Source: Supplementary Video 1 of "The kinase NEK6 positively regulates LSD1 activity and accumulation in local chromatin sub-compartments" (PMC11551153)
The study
The authors ask how NEK6 affects LSD1, using reporter cells, phosphorylation assays, light-induced condensation in cells and purified proteins. One part examines the N-terminal intrinsically disordered region (IDR) of LSD1 on its own in the test tube.

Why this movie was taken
It is part of the basic in vitro description of the IDR. No cells are present: the sample is purified recombinant LSD1 IDR fused to the fluorescent protein mVenus (IDR-mV), wild-type as far as the text indicates. Droplets were induced by lowering salt and adding the crowding agent PEG; the exact mix for this movie is not stated. The view is a single bright-field panel, so contrast comes from refraction and mVenus fluorescence is not shown. The round bodies are what the paper calls droplets. It is one of three similar movies (1 to 3). There are 31 frames; the frame interval is not given. A scale bar at lower right carries no readable value.

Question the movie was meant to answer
How do the IDR droplets behave over time, and is that behaviour more like a liquid or a solid?

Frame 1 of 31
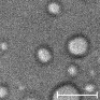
The purified LSD1 IDR has already demixed from its buffer, forming protein-rich droplets within a more dilute solution. LSD1 is a nuclear enzyme that removes methyl groups from histone H3. Its flexible N-terminal tail lies outside the folded catalytic part, so this sample isolates what the tail, fused to mVenus, can do without the enzyme core, chromatin or cells. A disordered chain can make many weak, short-lived contacts with its neighbours. In related work, reversing the charge of an acidic patch in this same IDR increased its condensation (PMC12612597), so electrostatics matter. Low salt screens charges less, which should strengthen any electrostatic attractions, while PEG crowds the protein and favours the dense phase. The droplets stand out because they refract light differently from the surrounding solution, as expected of concentrated protein.

Droplets of very different sizes coexist, as would be expected if they nucleated at different times or had already merged. Their outlines are smooth and none is branched, consistent with surface tension acting on a fluid, but several are not true circles. The mid-sized droplet near the centre is nearly 30% longer than wide, and two of its larger neighbours are stretched by about 15–20%, each along a different axis. Recent fusion, pinning to the glass or a set interior could each hold such shapes. Outline alone cannot exclude a gel that set after forming. The test is whether touching droplets coalesce and relax into one sphere, or stick together and keep their shapes.

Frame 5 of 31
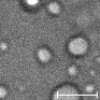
Most of the IDR droplets are holding their place and size, while others move through the solution around them. A large droplet is drifting in at the top edge: its dark rim came into view first, then its very bright centre. It probably floats above the plane of focus, where a dense, rounded body focuses light like a lens. A faint, broad patch above the large round droplet is probably another suspended droplet, out of focus, rather than new condensation, which would be expected to start small.

The stationary droplets have probably settled on the glass and stuck there, since free droplets of their size should jiggle or drift. The oval droplet has stayed oval with the same tilt, which weakens my earlier idea that it was relaxing after fusion; slow relaxation, pinning to the glass or a set, gel-like interior remain possible. No droplets have merged yet, but the newcomer now lies close to a settled droplet, so a fusion test may be near.

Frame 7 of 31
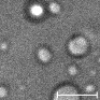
The suspended IDR droplets are being carried through the buffer over droplets that stay put, probably by a slow flow. The very bright newcomer has moved fully into view and past its settled neighbour's side, while the faint, out-of-focus patch has travelled in a similar direction, toward the large round droplet. That shared heading favours flow over independent Brownian wandering, and the fixed droplets rule out movement of the whole sample. The patch's travel also supports reading it as a floating droplet rather than new condensation.

The newcomer has not fused with its neighbour. Their rims overlap in projection, but the newcomer's lens-like brightness suggests it is still at another height, so this is not evidence against fluidity. The large round droplet now looks slightly notched on its upper side as the faint one reaches its edge; light bent by the passing droplet is the likeliest cause, though contact between them is possible. The oval droplet has still not rounded up.

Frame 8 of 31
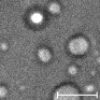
The flow has carried the suspended IDR droplet past its settled neighbour without the two merging. In one frame it travelled about two-thirds of the width of its bright centre, while the neighbour stayed put and was neither dragged along nor stretched, and no bridge formed between them. Fluid droplets that truly touched might be expected to stick or begin to coalesce, so this clean separation supports my reading that they were at different heights. It therefore says little about whether the interior is liquid or solid. The carried droplet keeps its intense lens-like brightness, so it has probably not settled, and it is now heading roughly toward the oval droplet.

The notch in the large round droplet has softened, although its upper side still looks slightly flattened. The faint patch now seems to lie along that droplet's side, which fits passing optical interference better than a lasting dent, but brief contact with slight deformation remains possible. The oval droplet has kept its shape.

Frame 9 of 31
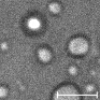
The flow is still carrying the suspended IDR droplet, which has now moved clear of its settled neighbour. It travelled about half the width of its bright centre, and a strip of plain buffer now separates the two dark rims. The neighbour kept its position and outline, with no tether or lasting deformation, as expected if the two never touched. The carried droplet's path also leans away from the oval droplet, so my earlier suggestion that it was heading there looks wrong; on this course it would pass to one side.

The large round droplet has lost its notch and has a smooth upper edge again, but it still looks wider across than it did before the visit, while the faint patch beside it has weakened and lies farther along its side. A change that follows the passing patch favours added light from a droplet at another height, although brief contact followed by surface-tension recovery would look similar. The oval droplet still has not rounded up. With no clear contact yet, the liquid-or-solid question remains open.

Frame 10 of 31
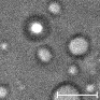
The flow is now carrying the suspended IDR droplet toward the oval one, so my last note dismissed that heading too soon. The carried droplet moved by a little under half the width of its bright centre and also swung sideways, leaving only a narrow strip of buffer between the two dark rims. The sideways swing is probably Brownian jostling or uneven flow added to the steady drift. An attraction between the droplets is not needed to explain it, and the oval droplet has neither shifted nor stretched toward its visitor. The carried droplet is still intensely bright, so it may again pass overhead rather than make contact.

The faint patch now appears beyond the lower side of the large round droplet, which has gone back to about the slight elongation it had at the start. That passage without a merger or lasting dent further supports a floating droplet at another height. Neither encounter yet tests whether the interior is fluid.

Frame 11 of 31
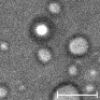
The suspended IDR droplet has come alongside the oval one, and their dark rims now meet where a strip of buffer separated them before. It moved by a little under half the width of its bright centre, mostly sideways and only slightly closer. Two sideways steps in a row suggest that uneven or turning flow contributes, though Brownian jostling could still do this. Rim overlap is not contact: the bright centres remain well apart, no bright neck joins them, and the carried droplet is still intensely lens-like, so it probably lies higher. The oval droplet has stayed in place and is as elongated as before, so nothing yet suggests that it is yielding or relaxing.

The faint patch has drifted farther from the large round droplet and now lies over a tiny droplet that has been dimly visible at this spot since the start. The tiny droplet has brightened sharply, probably because the floating droplet above adds its own focused light, so new condensation is not needed. Fluidity remains untested.

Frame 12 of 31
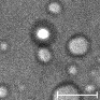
The suspended IDR droplet is now closing directly on the oval one, moving by about a third of the width of its bright centre. Its sideways swing has nearly stopped, so Brownian jostling on top of a slow drift now seems at least as likely as a turning flow. Where the two rims overlap, the shadow has deepened, as expected if light deflected by each droplet simply adds up. A protein bridge should instead appear as a neck joining the bright bodies, and none is visible. The oval droplet has neither shifted nor bulged toward its visitor, so there is no sign of coalescence yet. The visitor's unchanged lens-like brightness suggests that it is still higher up.

The tiny droplet under the faint patch has returned to its earlier dimness as the patch moved away. This supports a brief boost of light from the passing droplet rather than growth. Fluidity is still untested.

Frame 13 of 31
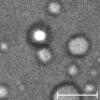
The suspended IDR droplet is sliding past the oval one rather than meeting it head-on. It moved by about a third of the width of its bright centre, mostly sideways, and ended only slightly nearer. The return of sideways motion, now in the opposite direction, after one nearly direct step fits Brownian jostling on a slow drift. The deepest shadow still lies between the two droplets, as overlapping rims would produce, and no bright neck joins them. The oval droplet has held its position; its slight change in outline is no larger than earlier flicker. The visitor's halo and intensely lens-like centre are much as before, so there is no sign that it is settling. Fluidity remains untested.

The tiny droplet remains dim in the same place now that the faint patch is barely detectable, which fits a persistent droplet that a floating neighbour lit only in passing.

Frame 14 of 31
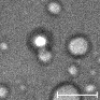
The suspended IDR droplet has made its closest approach yet to the oval one, and this is the first frame in which coalescence is a serious possibility. It moved almost straight inward by about half the width of its bright centre, a longer step than the last few. The deep shadow that separated the pair has opened in the middle, leaving a grey bridge flanked by dark notches.

If the droplets have touched, this could be a neck of IDR protein forming as their interfaces join. However, most of the grey zone lies where the oval droplet's near side already was, so the visitor's dark rim passing over that body could produce the same look. The visitor has kept its round, lens-like centre, and the oval droplet's far edge has barely moved, so neither has clearly given up its shape. A widening neck and a shared outline would show fusion; clean separation would favour overlap at different heights.

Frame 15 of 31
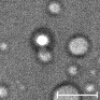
The suspended IDR droplet has not gone on to merge with the oval one. It has slid sideways and slightly away, by about a fifth of the width of its bright centre, a much shorter step than the last. If a fluid neck had formed in the previous frame, surface tension should widen it and draw the two bodies together. Instead the grey bridge has dimmed and is still flanked by dark notches, and the visitor's centre remains round and lens-like. This weakens the coalescence reading and favours the visitor's dark rim crossing the oval droplet at another height.

The oval droplet has stayed in place, but its near side now looks dimpled. Shading from that rim is the simplest cause, though light contact pressing on a soft surface is possible. Contact without fusion cannot be excluded either: a thin film of buffer can delay merging even between liquids, and a very viscous droplet would fuse slowly. One short step cannot separate these, so fluidity remains untested.

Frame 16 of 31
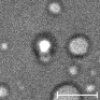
The suspended IDR droplet has swung back and moved onto the oval one, so the slight retreat in the last frame was not the start of a separation. It travelled about half the width of its bright centre. That centre now tapers toward the oval droplet, of which only a dim remnant shows at the far side, and one egg-shaped dark rim surrounds the pair.

This is how two fluid droplets might look while their interfaces join and protein flows into a shared body. It is also what a floating droplet would produce by passing over a fixed one: the taper lies where the oval droplet's near side was, so the light both bodies gather would add up there, while the visitor's dark rim dims the rest. The oval droplet's far edge has stayed in place, which leans slightly toward overlap. Coalescence should leave one larger, rounding droplet; if the visitor is only passing, the oval one should reappear intact.

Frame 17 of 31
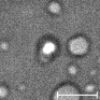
The suspended IDR droplet is still engaged with the oval one, but whether they are joining or only overlapping remains unsettled. Its bright centre moved by about 0.4 of its width, mostly sideways toward the large round droplet, and the taper has become a broader oval slanting back toward the oval droplet's body. The remnant at that droplet's far side is fainter but has barely moved.

If the two have coalesced, this would be a shared body shortening as surface tension pulls protein together, with the remnant being absorbed. However, a fluid droplet anchored to the glass should hold back its partner, whereas the bright centre moved sideways about as freely as before. A floating droplet focusing light through different parts of the fixed one explains the turning elongation more simply, with its dark rim dimming the remnant. Overlap therefore stays slightly favoured. The next test is whether the remnant disappears for good or the oval droplet returns intact.

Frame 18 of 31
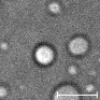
The two IDR droplets have coalesced, which is the movie's first clear evidence that they behave as liquids. The visitor's lens-like centre and the oval droplet's remnant have both gone, replaced by one smooth, nearly circular body with a single dark rim. The body is centred on the oval droplet's old site and covers about twice the area that droplet had, so it has gained material and the visitor has not simply left. My preference for mere overlap in the last note now looks wrong as a forecast: the visitor must have come low enough to touch, although the earlier shading may still have been overlap before contact.

Once the interfaces joined, surface tension probably pulled the protein into a sphere-like shape, which requires IDR chains to break and remake their weak contacts. A rigid gel should have kept two lobes. The new body is only about 4% longer than wide, against nearly 30% for the oval droplet, so rounding was essentially complete within one frame interval; without that interval's length, viscosity cannot be estimated. Because the merged body formed at the oval droplet's site, that droplet was probably anchored to the glass, and its persistent shape probably reflected pinning rather than a set interior.

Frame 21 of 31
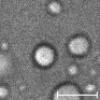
The merged IDR droplet has stayed a single, nearly circular body, which confirms the coalescence: the oval droplet has not reappeared and no visitor has drifted out the other side. Its drift has almost stopped, so it has probably inherited the oval droplet's attachment to the glass.

Just after the merger, its lens-like centre dimmed and broadened by roughly 5%, with a slight shift, and then changed little. The fluid probably sank and spread a little on the glass, since a lower, flatter cap focuses light less strongly. A change in height relative to focus could look similar, and broadening this small is no proof of wetting. If it did spread, my last note was too quick to call relaxation complete: the outline rounded first, and the height may have adjusted one frame later.

A broad, faint patch has just appeared at the left edge, probably another suspended droplet above focus. The other settled droplets are unchanged.

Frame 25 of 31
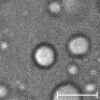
The merged IDR droplet has settled into a stable state: through this interval it keeps its place, round outline and bright-centre width. It therefore shows no sign of splitting again or continuing to spread. Surface tension and its probable attachment to the glass now seem balanced, although liquid and later-set interiors would look alike without another fusion.

Suspended droplets keep moving around it. The faint patch at the left edge travelled down toward the settled droplet below and then vanished, while that droplet brightened briefly and dimmed again without lasting growth. Light gathered by an overlapping droplet fits this better than absorption, though a focus change could contribute. A large, lens-like droplet also entered at the upper right and withdrew within a few frames, and another faint patch now lies beside the uppermost settled droplet. These reversing or brief appearances show that free droplets remain mobile, but supply no second coalescence. The liquid reading still rests on one fusion.

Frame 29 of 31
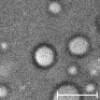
A suspended IDR droplet has probably crossed above a settled one without touching it, so this passage does not test whether contact leads to fusion. The faint patch that was beside the uppermost settled droplet moved down to the large round droplet, the merged body's nearest large neighbour. That droplet brightened for one frame while the patch was hidden, then dimmed as a faint patch emerged on its far side and moved toward the tiny droplet below. The settled droplet kept its place and size, so light gathered by both bodies explains the brightening better than absorption. This reappearance strengthens the same reading of the earlier passage over the settled droplet at the field's edge. The tiny droplet also looks brighter with the patch beside it, as it did when an earlier patch passed. The floating bodies keep travelling in the same general direction, as a slow flow would carry them.

The merged droplet remains round and the same size, with no sign of separating. Another faint patch and a dark rim at the edges of the field suggest more mobile droplets. With no second fusion, the evidence for fluidity is unchanged.

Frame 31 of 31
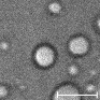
The merged IDR droplet ends the movie as one stable, nearly circular body, 13 frames after the fusion, while suspended droplets keep drifting past without a second merger. The faint patch by the tiny bright spot moved on and left view, and the spot dimmed but stayed in place, which supports a small, persistent droplet lit partly by its passing neighbour. The left-edge patch also faded as it moved down toward the settled droplet, which brightened slightly and then dimmed without growing. At the right edge, a rim faded and then returned with a bright centre, so another lens-like droplet is entering.

Overall, the behaviour is more like a liquid: the IDR chains rearranged quickly enough for two droplets to become one round body between frames, which a rigid solid would not do. However, this rests on one fusion. Without a frame interval or a readable scale, viscosity cannot be estimated, and later stiffening or molecular exchange with the buffer was not tested.

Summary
The LSD1 tail behaves as a demixed, protein-rich phase. Its IDR-mV chains probably cohere through many weak contacts, favoured here by low salt and PEG; in related work, reversing the charge of an acidic patch in this IDR increased condensation (PMC12612597). Demixing had already happened by frame 1, so nucleation was not seen. Most droplets stayed put, probably stuck to the glass, and several kept slightly stretched outlines throughout. Others drifted past above them in a shared general direction, probably on a slow flow.

By frame 5 a suspended, lens-like droplet was entering. It passed one settled droplet without merging (frames 7–9), then approached an oval one. From frame 14 to frame 17 the two overlapped in projection, but contact could not be separated from passage overhead. By frame 18 they had become one nearly circular body centred on the oval droplet's site, with about twice its area. That body then shifted slightly and broadened by about 5%, consistent with settling on the glass, and stayed single through frame 31, only about 5% longer than wide. Later passages of suspended droplets produced no second merger. The frame interval is unknown, so times are frame numbers only.

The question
The movie answers this partly: the behaviour is more liquid than solid. The key evidence is frames 17–18, where two bodies became one rounded droplet with a single rim, and frames 18–31, where they never separated. Before fusion, frame 13 shows them distinct. Rigid solids should have kept two lobes. The paper's two companion movies (Supplementary Videos 2 and 3) each show the same kind of event, a lens-like visitor and a settled droplet becoming one body between consecutive frames, so the fusion here is not a lone accident. The smooth outlines in frame 1 agree with fluidity, but several were stretched and never relaxed, and outline cannot exclude a gel that set after forming. Drift and passage without merger (frames 7–13) show mobility of whole droplets, not fluidity inside them. One fusion per movie, without a time interval or readable scale, gives neither viscosity nor proof that every droplet is fluid. Condensates measured elsewhere were viscoelastic, and the rate of stress relaxation helped set their fusion speed (PMC8514506), so fusion does not show a simple liquid. Internal exchange was not measured.

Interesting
First, fusion came about four frames after the close approach in frame 14, and the visitors in both companion movies also lingered beside their partners for many frames before fusing abruptly. A thin buffer film, or charge on the droplet surfaces, may delay merging; a height difference is equally plausible. Confidence is moderate for the delay, low for its cause. Side-view or confocal imaging, and optical tweezers at several salt concentrations, would separate these.

Second, the oval droplet stayed nearly 30% longer than wide until fusion, yet the merged body was round one frame later and centred on the same site. Pinning to the glass is likeliest, and would also explain the other stretched settled droplets, but the oval droplet's interior could have been more viscous than its visitor's. Confidence in the persistent shape is high, in its cause low to moderate. Passivated glass and FRAP in individual droplets would test it.

Third, small settled droplets persisted beside much larger ones without shrinking: the projected areas of two well-isolated small droplets changed by only a few percent between the start and end of the movie. Coarsening by exchange through the buffer may be slow, or the movie short. Confidence is high for the observation, low for the cause. Longer, timed mVenus imaging of droplet volumes would test it, along with exchange measurements.

